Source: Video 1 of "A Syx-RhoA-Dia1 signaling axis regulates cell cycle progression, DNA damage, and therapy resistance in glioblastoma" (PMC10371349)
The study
The authors use lentiviral shRNAs to deplete Syx (gene PLEKHG5), a guanine nucleotide exchange factor that activates RhoA, in human glioblastoma cell lines, and test whether this affects cell growth, the cell cycle and division.

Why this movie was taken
It is the control of a set of three. U251 human glioblastoma cells carry a non-targeting shRNA (NT-sh); the other two movies show cells with one of two Syx shRNAs. The cells were also transduced with RFP-tagged histone H2B (red), which labels chromosomes. Red is overlaid on phase contrast (grey), which shows the cell outlines. Single panel, widefield live imaging with a 20x phase objective, one image every 10 min for 24 h; the clock at top left runs from 00:00:00 to 24:00:00. Scale bar 50 µm.

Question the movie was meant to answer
How do control cells and their labelled chromosomes behave over 24 h, do the cells divide, and if so how long does each division take?

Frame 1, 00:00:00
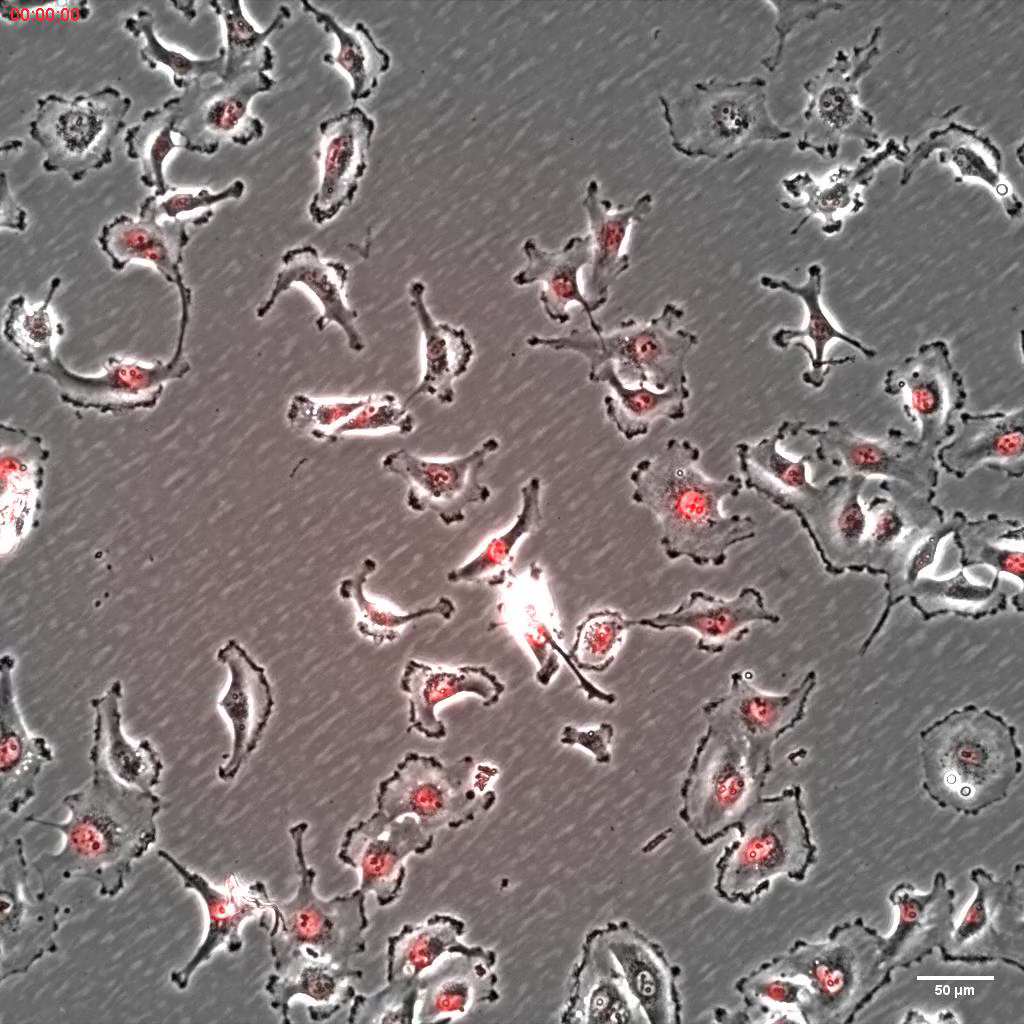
These U251 glioblastoma cells keep their Syx, because the non-targeting shRNA should leave it untouched, so they set the baseline for how this line crawls and divides. Syx loads RhoA with GTP. In animal cells generally, active RhoA drives actomyosin contraction through ROCK and formins: it retracts the rear of a migrating cell, stiffens the cortex as the cell rounds for mitosis, and closes the cytokinetic ring, where Ect2 is usually the main activator. Whether Syx contributes to division here is what comparison with the knockdown movies will test. H2B-RFP sits in nucleosomes, so it should show chromosomes condensing, aligning and separating.

At the start, nearly all the cells are in interphase. They are flat and adherent, and their H2B fills smooth nuclei interrupted by dark holes, most likely nucleoli, where chromatin is sparse. I see no clear metaphase plate or separating chromosome pair. The sparse cells have scalloped, probably ruffling margins, and many are crescent-shaped or drawn into long tails, suggesting motility that a single frame cannot prove. Several cells carry little or no H2B-RFP, so their divisions must be judged by shape. The intensely phase-bright mass near the centre is thick, perhaps rounded or piled-up cells or a dying one; brightness alone does not make it mitotic.

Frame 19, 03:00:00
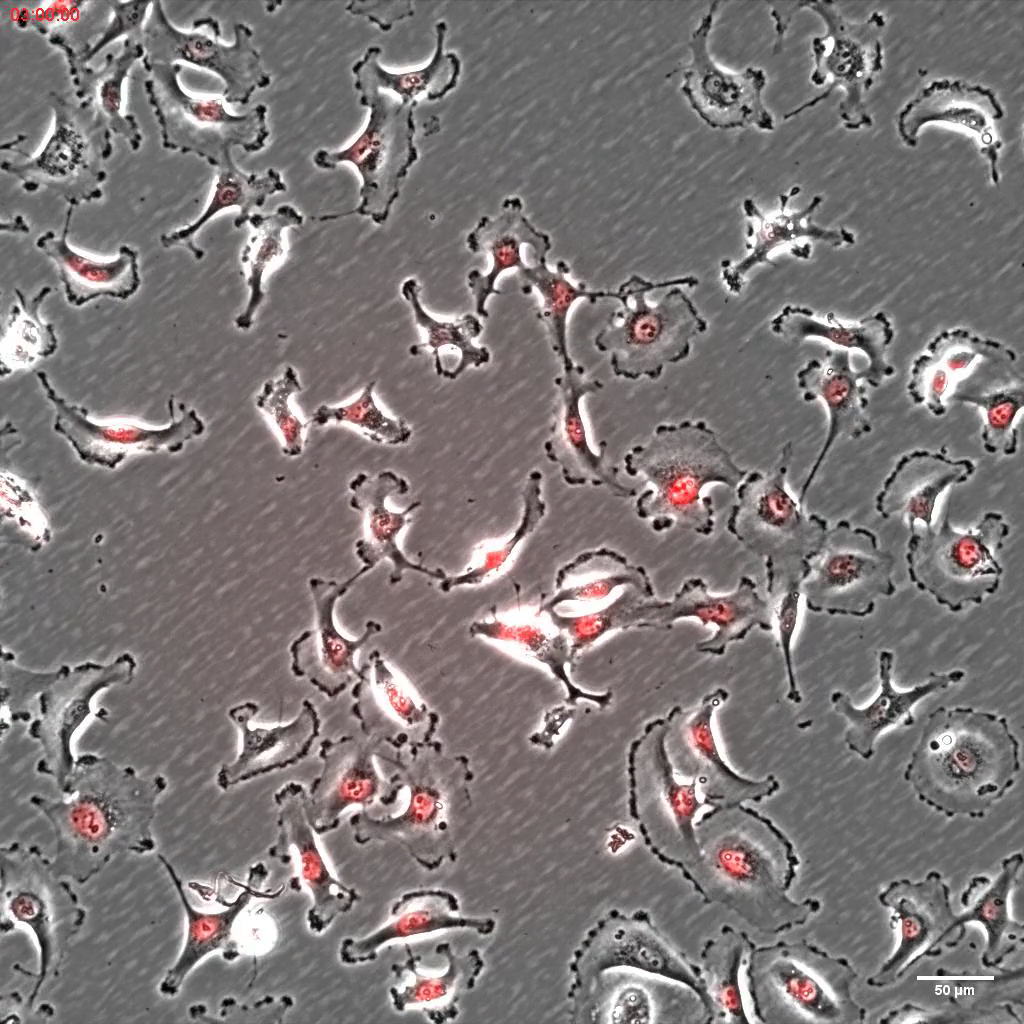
The control cells are cycling, and two of them divide during this interval. One at the left edge, already thick at 00:30, is a ball with faint, compact H2B by 01:40; it stretches at 02:10, blebs, and by 03:00 is settling as two cells. The other, near the right edge, is still spread at 01:30 with the nucleolar holes of an interphase nucleus. It is a ball by 01:50, its H2B draws out along the lengthening body at 02:20, and by 02:30 there are two H2B masses. By 03:00 two nuclei lie in spreading cytoplasm. Anaphase therefore begins about 30 min after rounding, and early respreading follows within another 40 min; I cannot resolve abscission. Rounding probably combines loosened adhesions, osmotic swelling and a RhoA-stiffened cortex, giving the spindle room.

A third cell, at lower left, contracts while its nucleolus-bearing nucleus is still visible and becomes a ball by about 02:50. Its faint, compact H2B suggests that it is entering mitosis.

Most other cells remain in interphase and crawl, confirming the motility their shapes suggested. One crescent-shaped cell at left pulls in its long tail between about 02:30 and 03:00, consistent with actomyosin contraction, whereas the discoid cell at far right barely moves.

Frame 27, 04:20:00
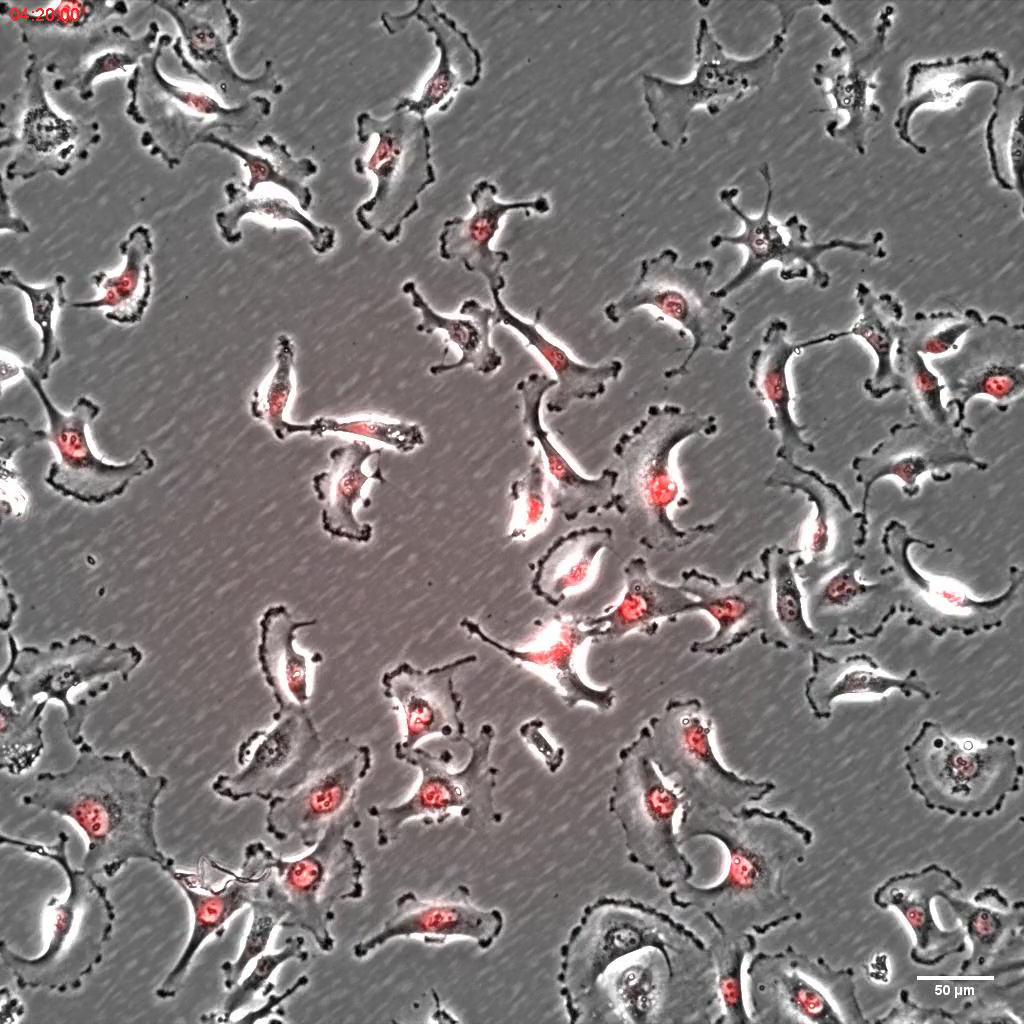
The rounded cell at lower left completes mitosis, which resolves its uncertain stage. It begins to elongate at about 03:10 and is stretched and knobbly by 03:20 to 03:30. Two faint H2B masses appear by 03:40, and by 04:20 two slender, flattening cells occupy its place, each with its own nucleus. From ball to shape change takes only 20 to 30 min and from ball to respreading roughly 1.5 h, similar to the earlier divisions. The lobing is probably cortical blebbing during anaphase and cytokinesis, when the contractile ring raises pressure inside the cell. The left-edge daughters also separate and flatten from about 03:10, and the right-edge pair has flattened again, each with its own H2B-positive nucleus.

Other cells repolarise without dividing. The cell with the strongest H2B, right of centre, changes from a near-disc to a crescent: one side becomes a smooth, concave rear while the opposite margin stays ruffled. That probably reflects rear actomyosin contraction opposing protrusion at the front. The crescent cell at left advances roughly 30 µm, while the far-right disc, still ruffled all round, stays put.

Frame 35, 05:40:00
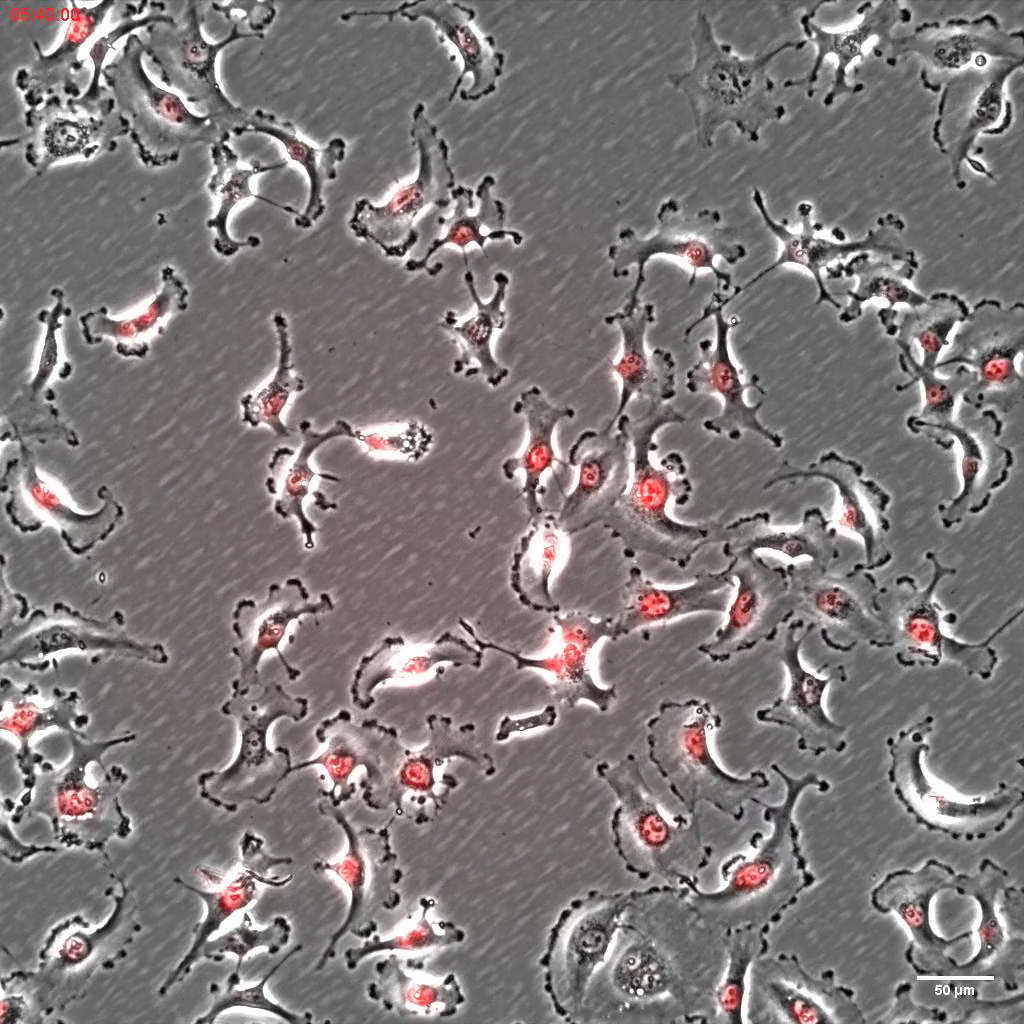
Motility dominates this interval: I see no metaphase plate or newly separating H2B pair, so the asynchronous population adds no clear division.

The far-right disc finally breaks symmetry. It is still nearly round at about 04:30, but by 04:50 one side has drawn in to a smooth, concave rear while the opposite margin stays ruffled. Its nucleus ends roughly 30 µm toward the ruffled side, so "staying put" was only a pause. A switch this fast probably reflects rear actomyosin contraction, perhaps RhoA-driven, biasing protrusion to the other side; Rho activity is not measured here.

Right of centre, a long H2B-positive cell pulls in its tail, shortens by about 04:50, then re-extends along a new axis, having travelled about 50 µm.

Just left of the strongest-H2B cell, its oval, phase-bright neighbour below thickens near 05:00, yet it keeps a ruffled margin and an elongated nucleus, so this is probably transient contraction rather than mitosis. The right-edge daughters remain neighbours, both interphase.

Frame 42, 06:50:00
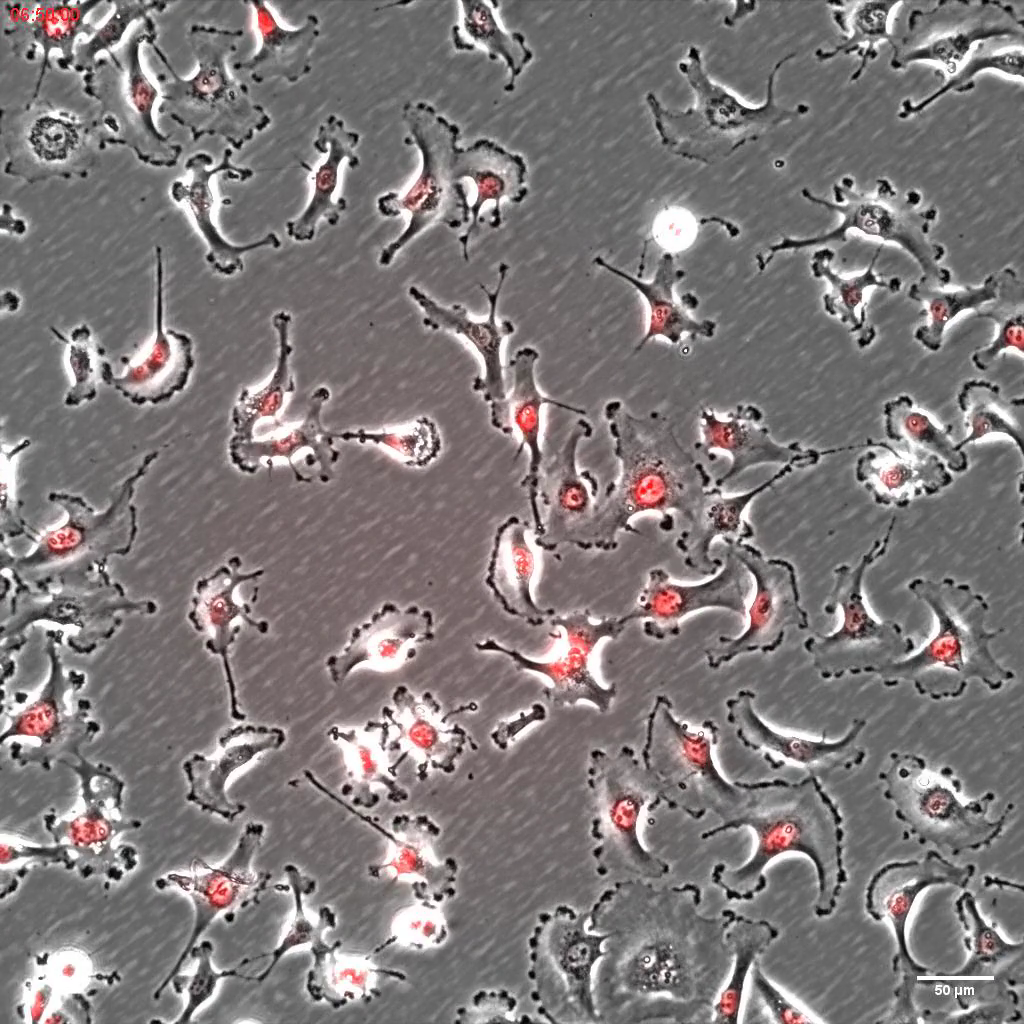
Mitosis returns as several control cells round up within about an hour. The clearest is an H2B-positive cell near the bottom, left of centre. It is still spread at 05:40, is a ball with one compact H2B mass from 05:50 to 06:10, and is two-lobed by 06:20. By 06:50 two H2B masses lie side by side in one still-bright body. Furrowing thus begins about 30 min after rounding, as in the first divisions, although glare hides the moment its chromosomes part; abscission is unconfirmed and respreading is still to come.

Above and right of centre, a crawling cell withdraws its lamella by about 06:20 and is spherical by 06:30. A stalk still reaches an outlying adhesive patch, probably a retraction fibre that could guide respreading. A lower-left cell becomes a ball with compact H2B by about 06:40. Both are probably in early mitosis, but halo glare hides any metaphase plate.

Interphase cells left of centre instead draw out long, thin tails, where the rear probably detaches more slowly than the body advances. The far-right crescent broadens again, so its polarity is reversible.

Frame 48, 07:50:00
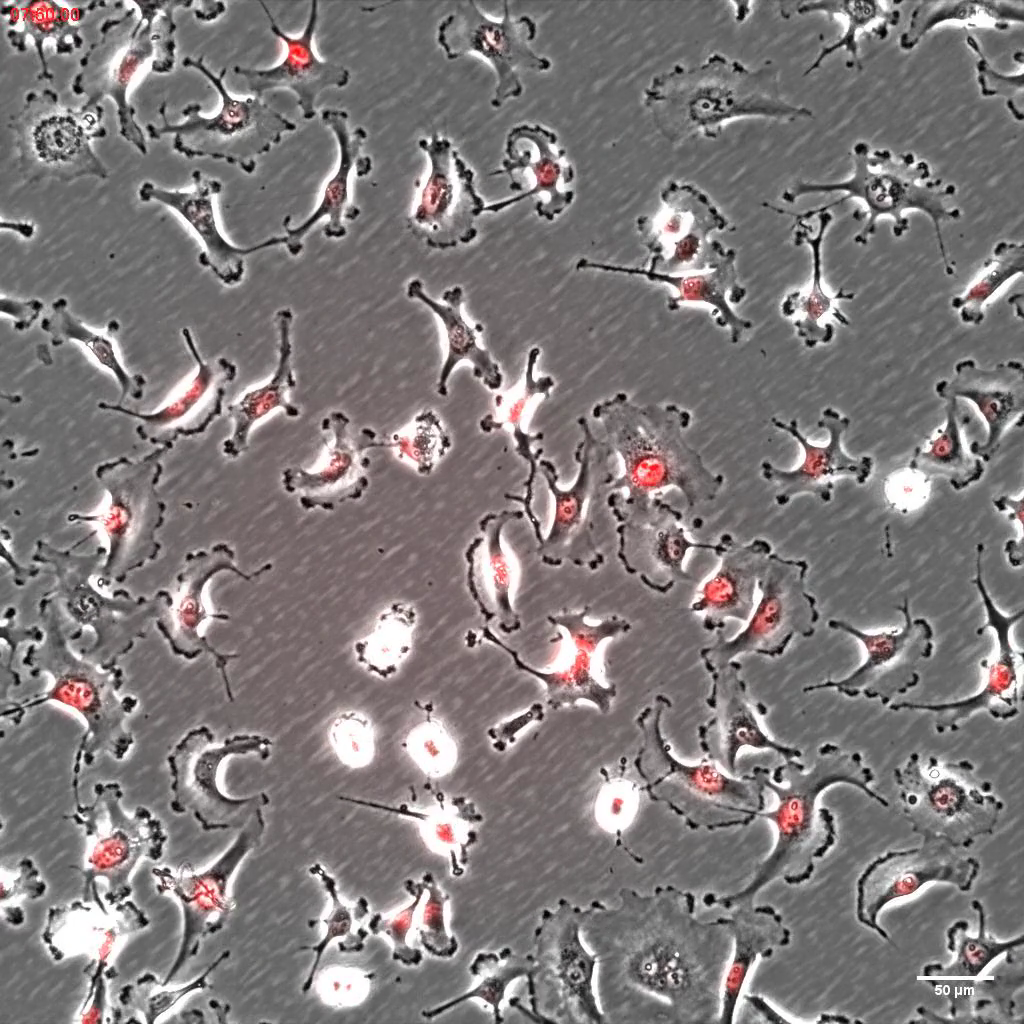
Mitosis now peaks: about eight cells are rounded or just furrowed, roughly a tenth of those in view. That could be chance or partial synchrony left over from plating.

The upper ball, round since 06:30, elongates by 07:10. By about 07:30 it has become two H2B-positive daughters that are already respreading, so ball to separation takes some 40 to 50 min. The bottom pair flattens by about 07:30, some 100 min after rounding. A second cell at the bottom edge, a ball by 07:20, gives the clearest chromosome separation: at 07:50 two small H2B masses lie apart inside a body that is still nearly round. The lower-left ball lobes at 07:20 and shows two H2B masses by 07:30.

Left of centre, a crescent cell is spherical by 07:10, stretched by 07:30 and knobbly by 07:40, probably anaphase followed by cortical blebbing. Its neighbour below turns from a ball into a two-lobed body at 07:40, showing furrow ingression about 40 min after rounding. The later rounders, two still trailing thin fibres, hold compact H2B and are probably before anaphase.

The central bright mass keeps its spiky, adherent shape, which argues against mitosis. Interphase cells keep crawling, and a lower-left crescent deepens its concave rear.

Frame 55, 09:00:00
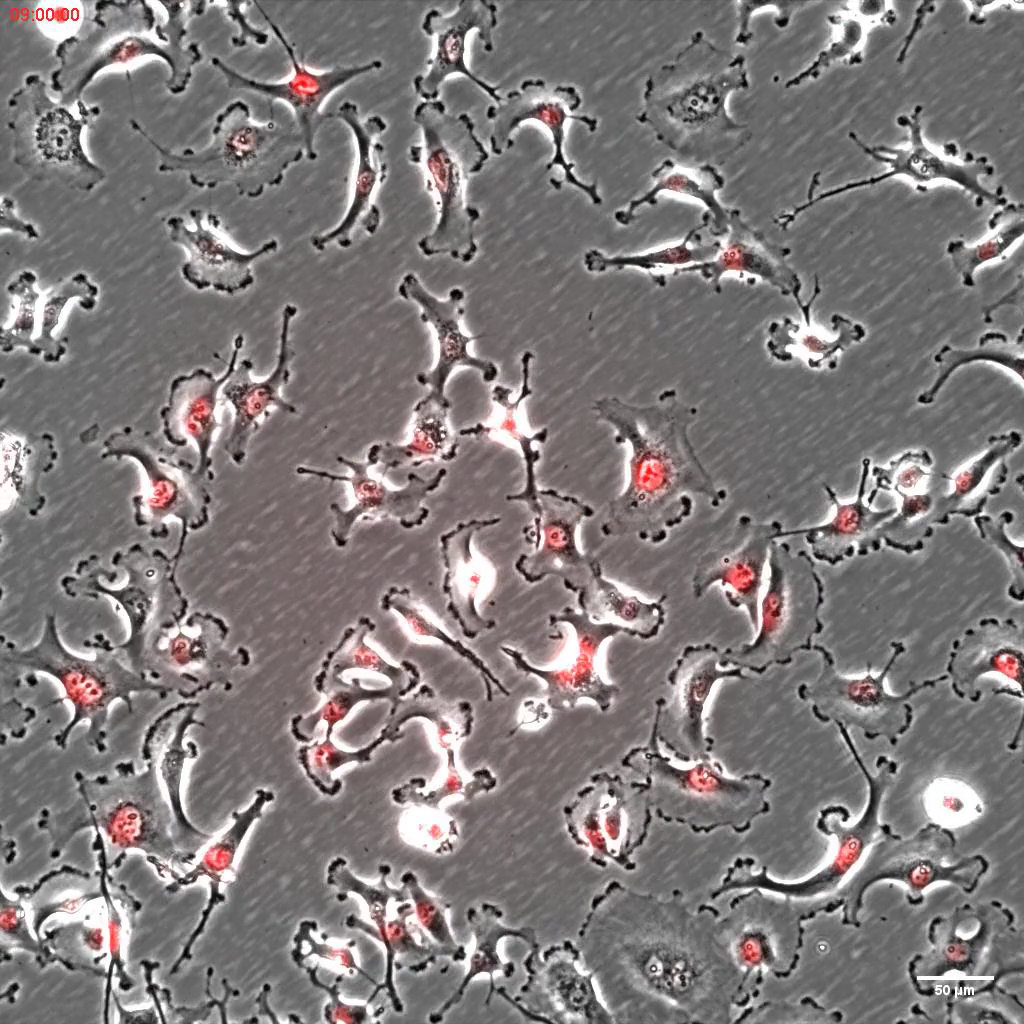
Most of the mitotic wave resolves into daughters, supporting my view that the later rounders were still before anaphase; only two or three round bodies remain by 09:00. The right-hand cell of the left-of-centre cluster has compact H2B at 07:50, stretches at 08:00, holds two H2B masses by 08:10 and spreads as a pair by 08:40. Chromosome separation and furrowing thus take about 20 min, and respreading about 30 more. Its lower neighbour pulls in its long fibre, is a sphere by 08:00, becomes two-lobed by 08:40 and knobbly by 09:00, so rounding to furrowing took roughly 40 min. A right-edge ball with compact H2B elongates at 08:10, blebs strongly and shows two nuclei by about 08:50.

Sister cells polarise as they reattach: several pairs face each other with smooth, concave sides while their outer margins ruffle, so they crawl apart. Contraction left over from cytokinesis probably makes the old furrow side each daughter's rear.

The wave is fading, but a flat lower-right cell becomes a ball with compact H2B by about 08:50. Near the bright central mass, a rod-like fragment without visible H2B collapses into a bead by 09:00, as it did around 02:30 and 06:30 before spreading again, so it is probably a cell fragment that contracts repeatedly rather than a tail losing its adhesion.

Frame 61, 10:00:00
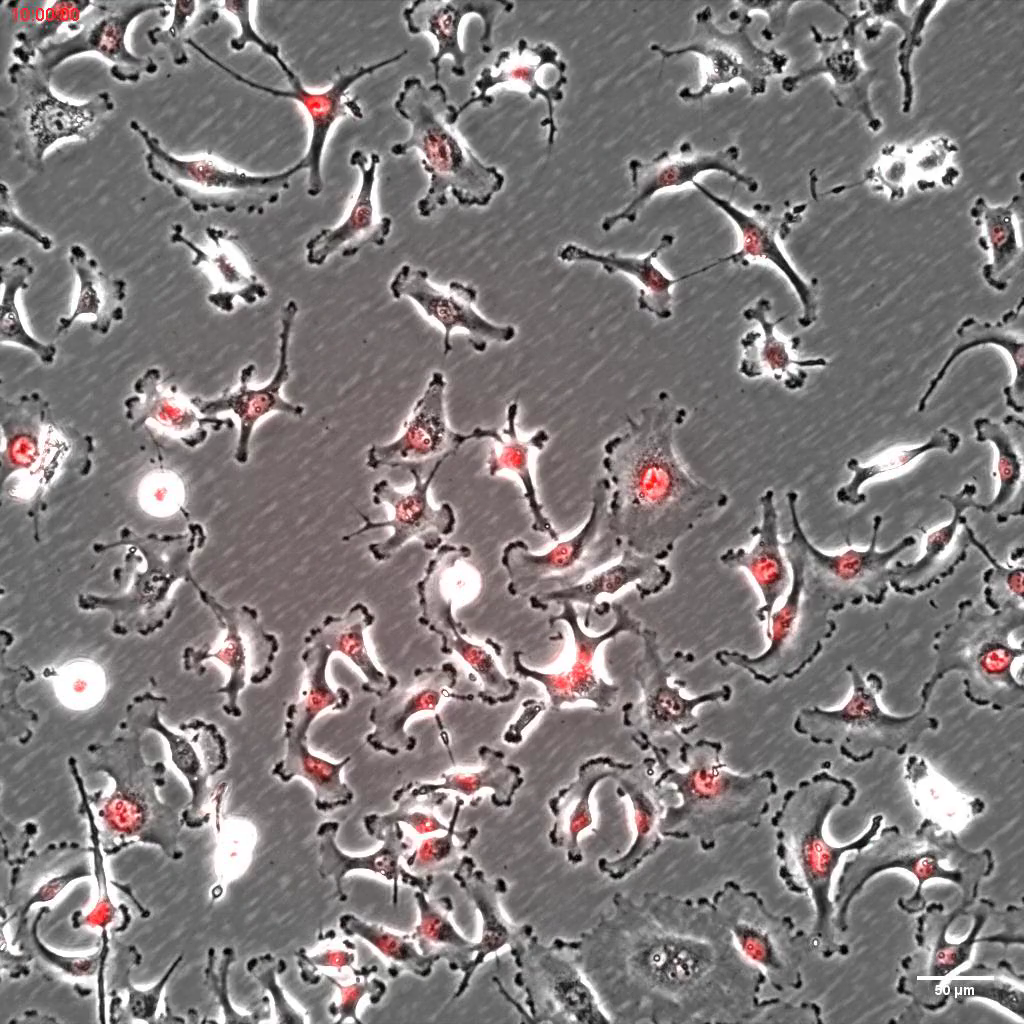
Mitosis picks up again after the lull near 09:00: five more control cells become balls by 10:00. A flat, star-shaped cell at left with strong H2B still has nucleolar holes at 09:00, contracts by 09:20 and is a ball with compact H2B by 09:30. Its chromosomes remain unseparated at 10:00, so it is probably still before anaphase. Its left-hand neighbour higher up is a ball by 09:50, and the central phase-bright cell below the strongest-H2B cell, which had long kept a ruffled margin, also finally rounds. A lower-left spindle cell is round by 09:40 and stretched at 10:00 with two small H2B masses, so it is in anaphase.

The upper-right cell is a ball with faint, compact H2B by 09:20, two-lobed at 09:50, and blebbing around two faint nuclei at 10:00, about 30 min from ball to furrow. The lower-right ball, round since 08:50, elongates only around 09:40. Such variation probably reflects how quickly each spindle satisfies its checkpoint.

Earlier sisters crawl further apart, concave sides facing. The beaded fragment near the central mass spreads into a rod again, as it has before; it may be a living, contractile cytoplast.

